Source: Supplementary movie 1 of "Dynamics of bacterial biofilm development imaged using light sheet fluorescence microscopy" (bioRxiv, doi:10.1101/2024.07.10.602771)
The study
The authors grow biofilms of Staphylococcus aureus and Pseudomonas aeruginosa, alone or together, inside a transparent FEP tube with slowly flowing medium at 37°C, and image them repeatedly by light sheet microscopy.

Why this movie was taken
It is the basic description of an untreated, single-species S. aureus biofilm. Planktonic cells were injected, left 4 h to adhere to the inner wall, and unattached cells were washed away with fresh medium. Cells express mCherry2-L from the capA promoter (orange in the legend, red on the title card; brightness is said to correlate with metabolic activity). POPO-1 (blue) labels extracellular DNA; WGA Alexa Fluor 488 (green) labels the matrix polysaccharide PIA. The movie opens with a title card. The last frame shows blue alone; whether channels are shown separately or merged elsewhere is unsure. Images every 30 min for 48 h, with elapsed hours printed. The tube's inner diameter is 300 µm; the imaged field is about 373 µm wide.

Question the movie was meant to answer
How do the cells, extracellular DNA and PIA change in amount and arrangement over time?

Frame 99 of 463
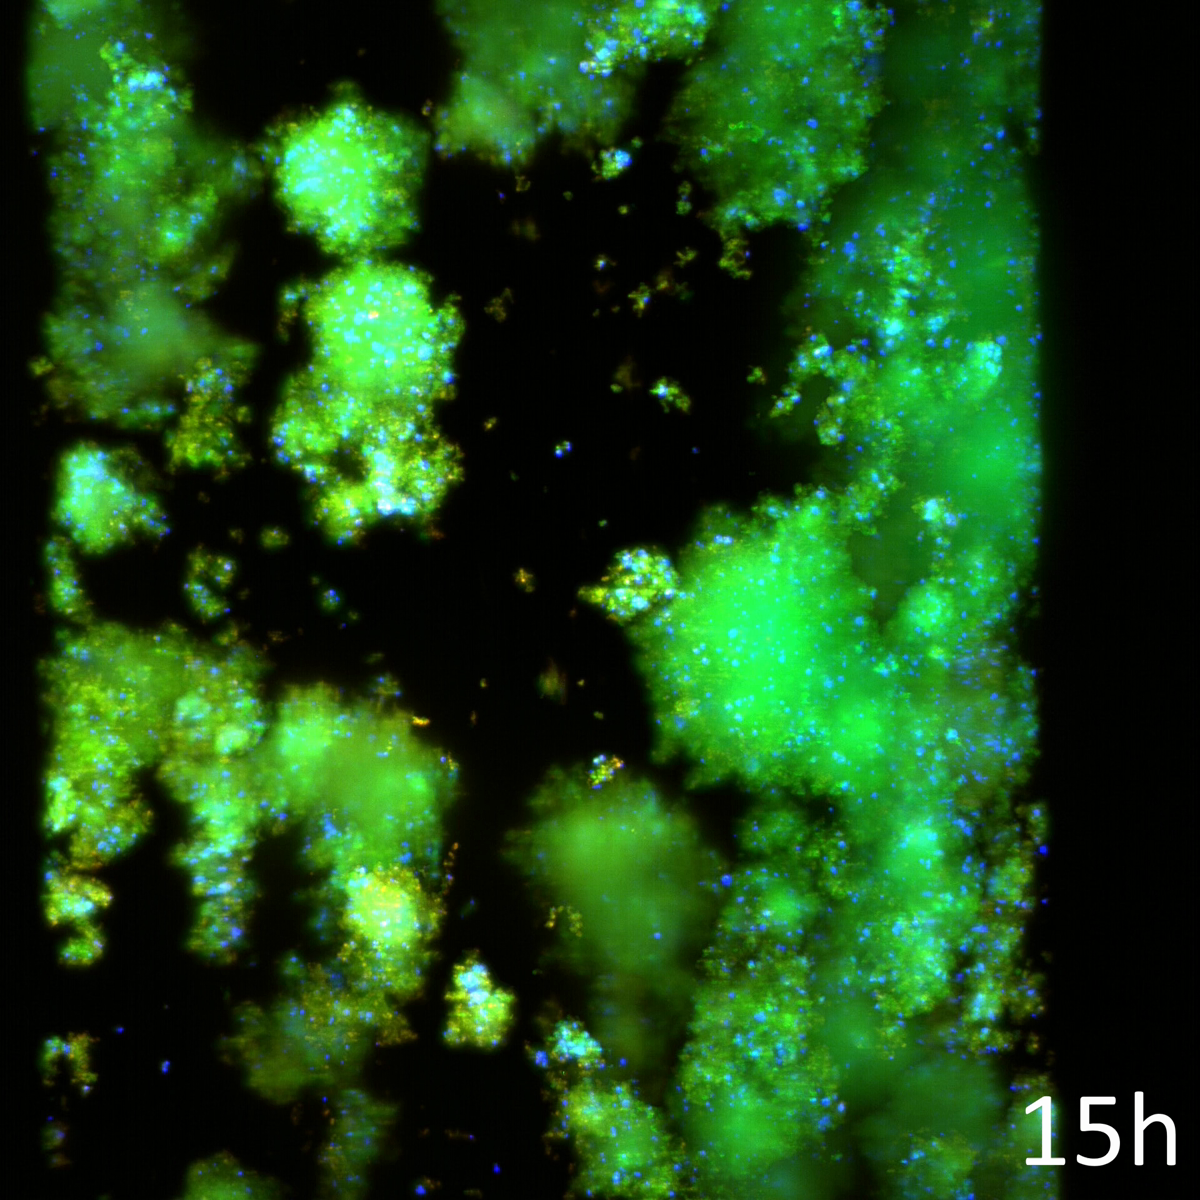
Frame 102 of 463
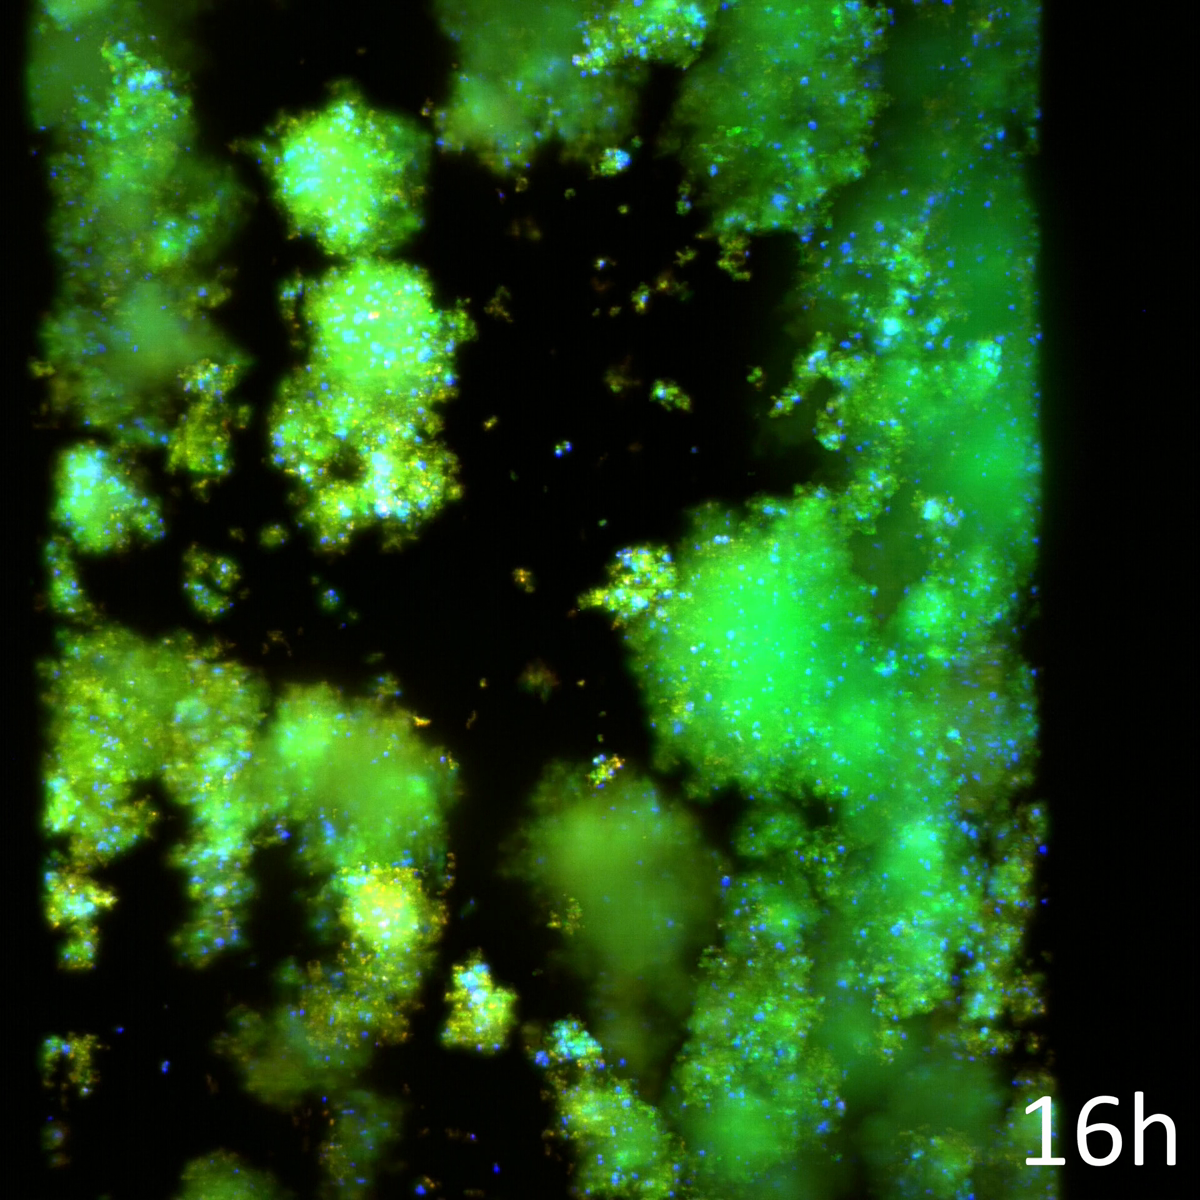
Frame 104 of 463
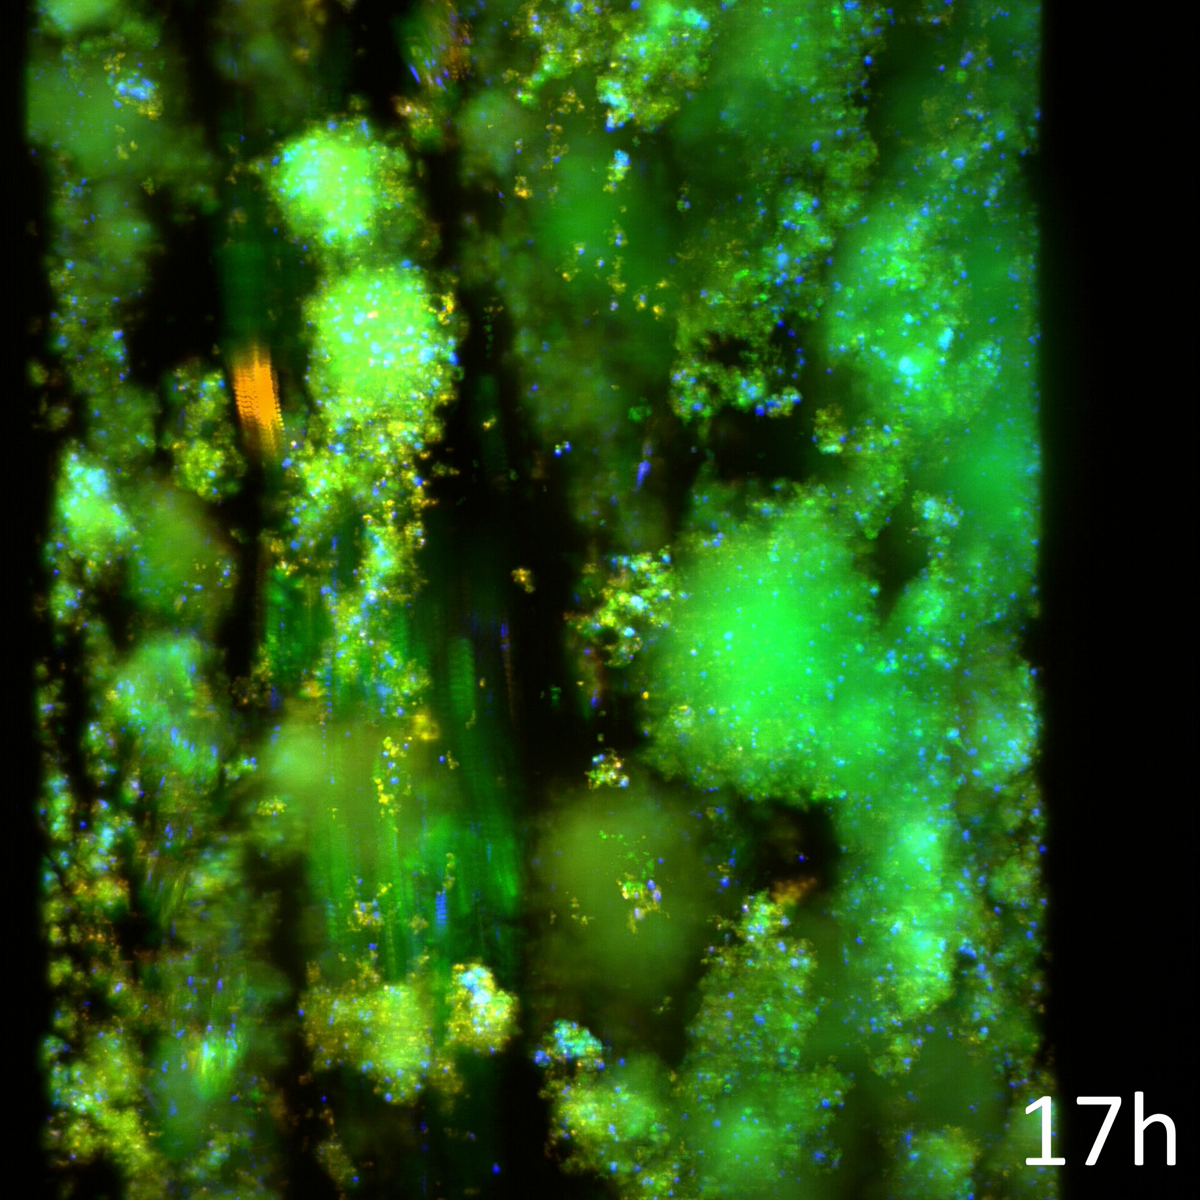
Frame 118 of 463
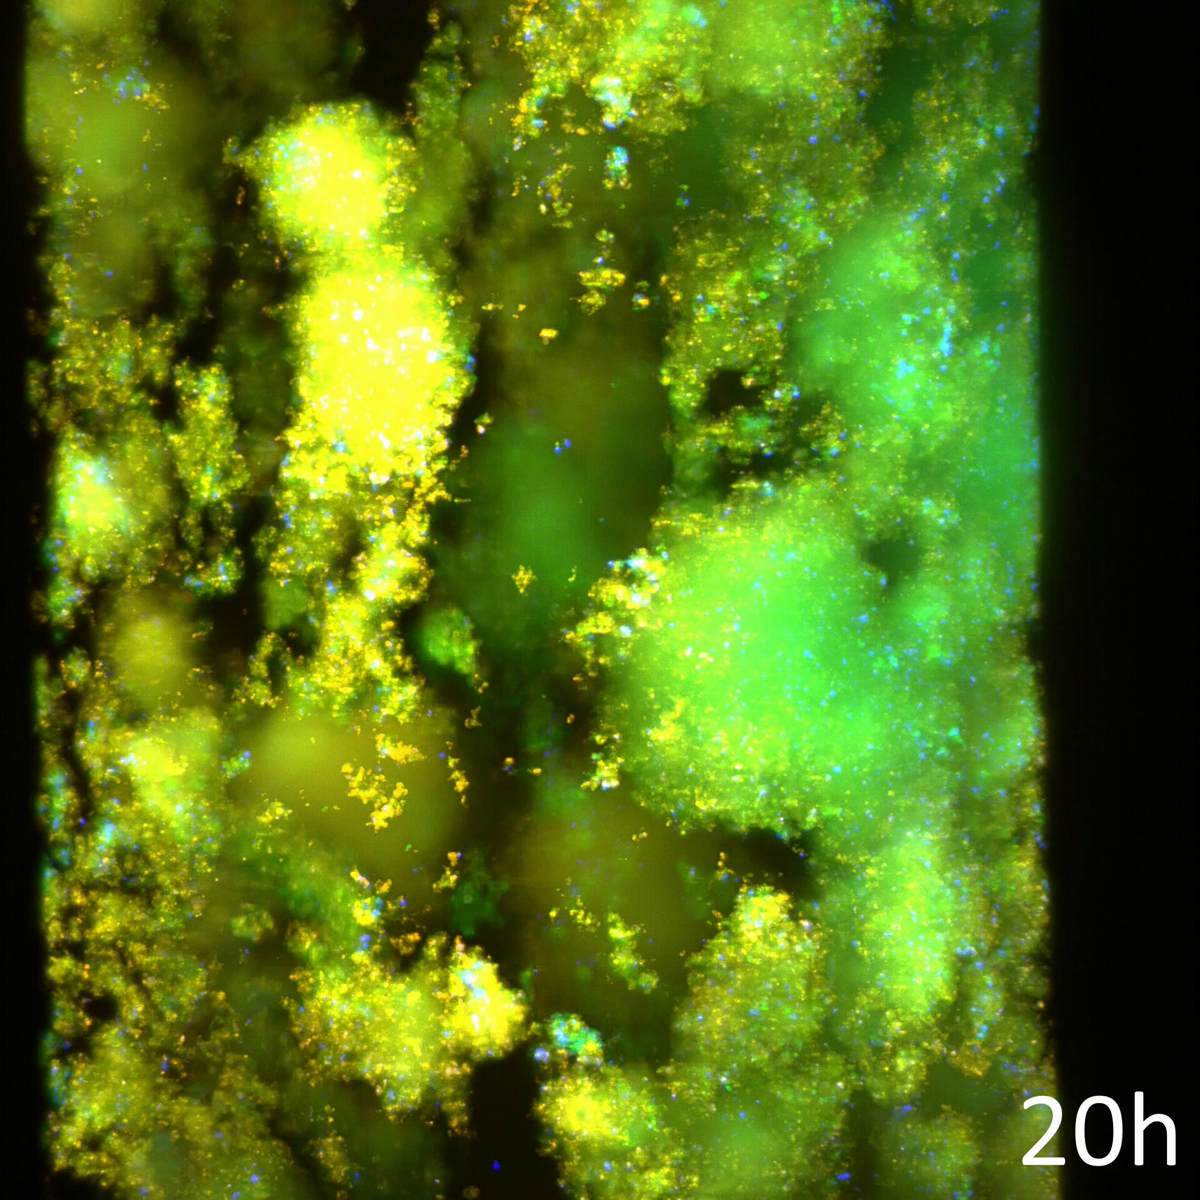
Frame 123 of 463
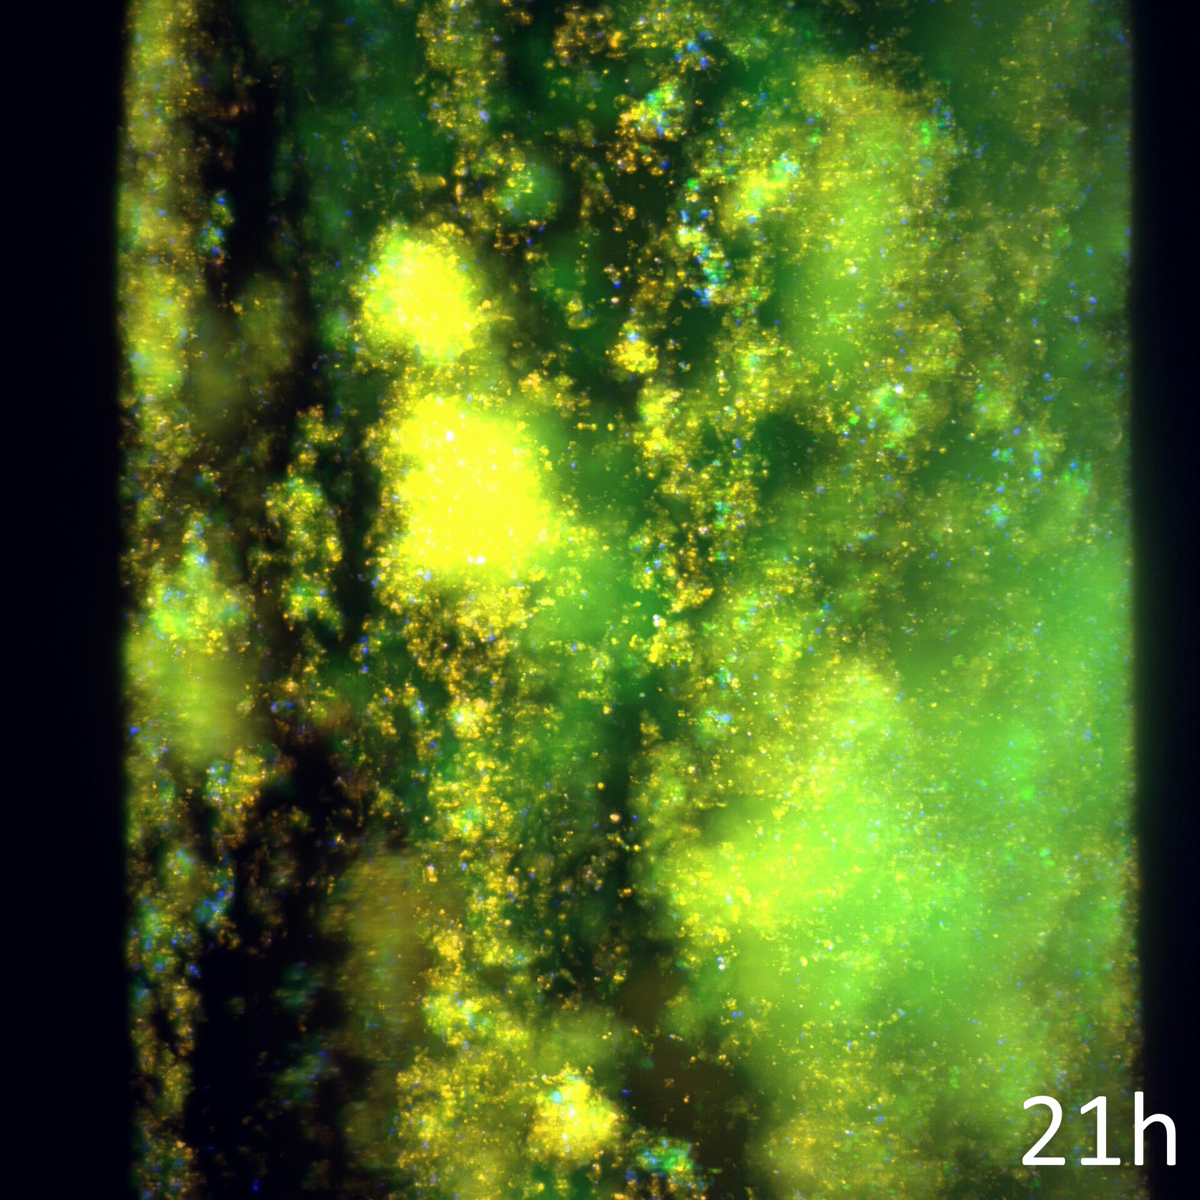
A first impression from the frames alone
Abrupt rearrangements recur about every 5-5.5 h and look externally paced. Seen: clusters vanish near 6 h, colonies smear near 11 h, the lower paired tower trails out near 17 h, the large mass spreads near 21-22 h, and further sudden changes come near 27, 33, 37-38, 41-43 and 46-47 h. Each takes about one imaging step, with little movement between. Inference: even spacing, despite very different biomass, suggests a pump, medium-change or bubble cycle acting on a viscoelastic mass. Much of the architecture described as 'untreated development' may therefore be set by repeated mechanical stress. A biological clock of matrix weakening is less likely.

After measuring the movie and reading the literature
Some biofilms lurch every five hours, on schedule
In 3 of 7 filmed runs, all of Staphylococcus aureus alone, the biofilm jumps suddenly at nearly the same hours (about 11.5, 17 and 22 h in all three), which suggests an outside disturbance every 5.2 hours or so, although what causes it was not found.

What could not be shown comes first. No pump or stage log is available, so the cause is untested, and the one flow measurement I could make does not support a simple surge: streaks of drifting cells changed in 1 of 8 movie-5 events.

What is seen is abrupt motion. Between half-hour scans the biofilm's texture normally correlates at 0.9 or more; at 6.5, 11.5, 17, 21.75 and 27.5 h it collapses in one step. In these 5 steps 45-83% of matched patches move more than 3 um; in the step after the first four, 5-12% do. Frames 82 and 104 caught motion mid-scan, with colours displaced and axial streaks. The reader's later list is weaker: 33 and 37.5 h are faint, 43 h fits, 41.75 and 44.5 h are off the grid. The five clear events are evenly spaced (P=0.0007), but all seven strongest are not (P=0.21). The 20-21 h change is a re-framing.

The best support is from other runs. Movie 5 holds two separately seeded S. aureus biofilms with different layouts. One steps at 6 of 6 times predicted from the main movie, on average 0.2 h away; the other at 3 of 4, with weak statistics and one step that may be a change of view. The other four experiments, P. aeruginosa, two cocultures and S. aureus with HQNO, show no such rhythm. So the pattern is in 3 of 7 experiments, and in 3 of 4 with S. aureus alone.

Matching hours across unlike biofilms favour an external clock (about 70%), and the syringe-pump line is the leading but unproven source (about 45%). Direction speaks against a single simple push: mostly down the tube in the main movie, mostly up in movie 5, where in one run colonies then drift back. Tube or stage slip remains possible, and timing within the biofilm cannot be excluded because growth also starts at zero.

The paper does not report the steps. It calls the flow smooth and harmless to structure and cell release continuous; Figs 1-3, 8, S1 and S2 show static times or profiles. Published S. aureus "exodus" under flow (PMC12844980) is the nearest opened result; recurrence and shared hours are what is left as new. Lasting effects on architecture were not tested.

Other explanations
1. Tube or stage slip, multiview rotation, or another imaging-side movement: about 15%. It is external too. For: bulk axial shift of 3-6 blocks (4 px each) in movie 5 steps with tube edges unmoved; six-angle imaging was used. Against: correlation stays low after removing the shift (0.35-0.42), and the one obvious re-framing, 20-21 h, left the main biofilm unchanged. 
2. Bubbles or manual handling: about 10%, external. For: valve and bubble trap in line. Against: regularity; no bubble in frames viewed. 
3. Biofilm-intrinsic timing or load-and-slip: about 20%. For: rhythm only in 3 of 4 S. aureus-only experiments, 0 of 3 with P. aeruginosa; a growth programme also starts at time zero. Against: same hours with different layouts, many wall colonies moving in one scan, little change of period with biomass. 
4. Chance, selection or display: about 10%. For: grid partly chosen after viewing; P=0.21 with all strong steps. Against: the 6 of 6 match in the diluted run, and scaling was removed from the measure.

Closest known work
Nearest opened: PMC12844980 (selected passages). Same: abrupt S. aureus loss ("exodus") under microfluidic flow, then regrowth. Differs: one loss phase per run, read as life cycle. Left as new: recurrence at about 5.2 h and matching hours across separate runs. 
PMC7231304 (abstract only): syringe-pump flow unstable at low rates from step-motor vibration; no biofilm, no multi-hour period. 
PMC11735801 (abstract only): steady fluid friction shapes B. subtilis pillars and streamers; no steps. 
Four searches only, so absence from print is weakly tested.

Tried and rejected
Raw frame difference: confounded by scaling and field shift. Regularity with all seven strongest steps: P=0.21, against. Comb test by circular shift: P=0.023 main (post hoc, the clock came from this movie), 0.030 diluted, 0.15 concentrated, 0.054 movie 2 (its one peak, 6.0 h, has r=0.93, too small to count), 0.74, 0.48 and 0.43 in movies 3, 4, 6. Movie 2's 11.5 h (brightness) and 24 h (re-framing) steps were removed. Movie 3's peaks (r 0.87-0.94) are off the clock. Movie 6 is full of moving debris. Tracer streak direction: only frame 103 stands out (z 4.5); not supportive overall. Frame 80 of movie 5: tube edges are the same and 83 of 152 patches match, so it is probably a real rearrangement, but global correlation is only 0.19 and a change of view is not excluded. My earlier statement that motion is mostly down-axis holds only for the main movie.

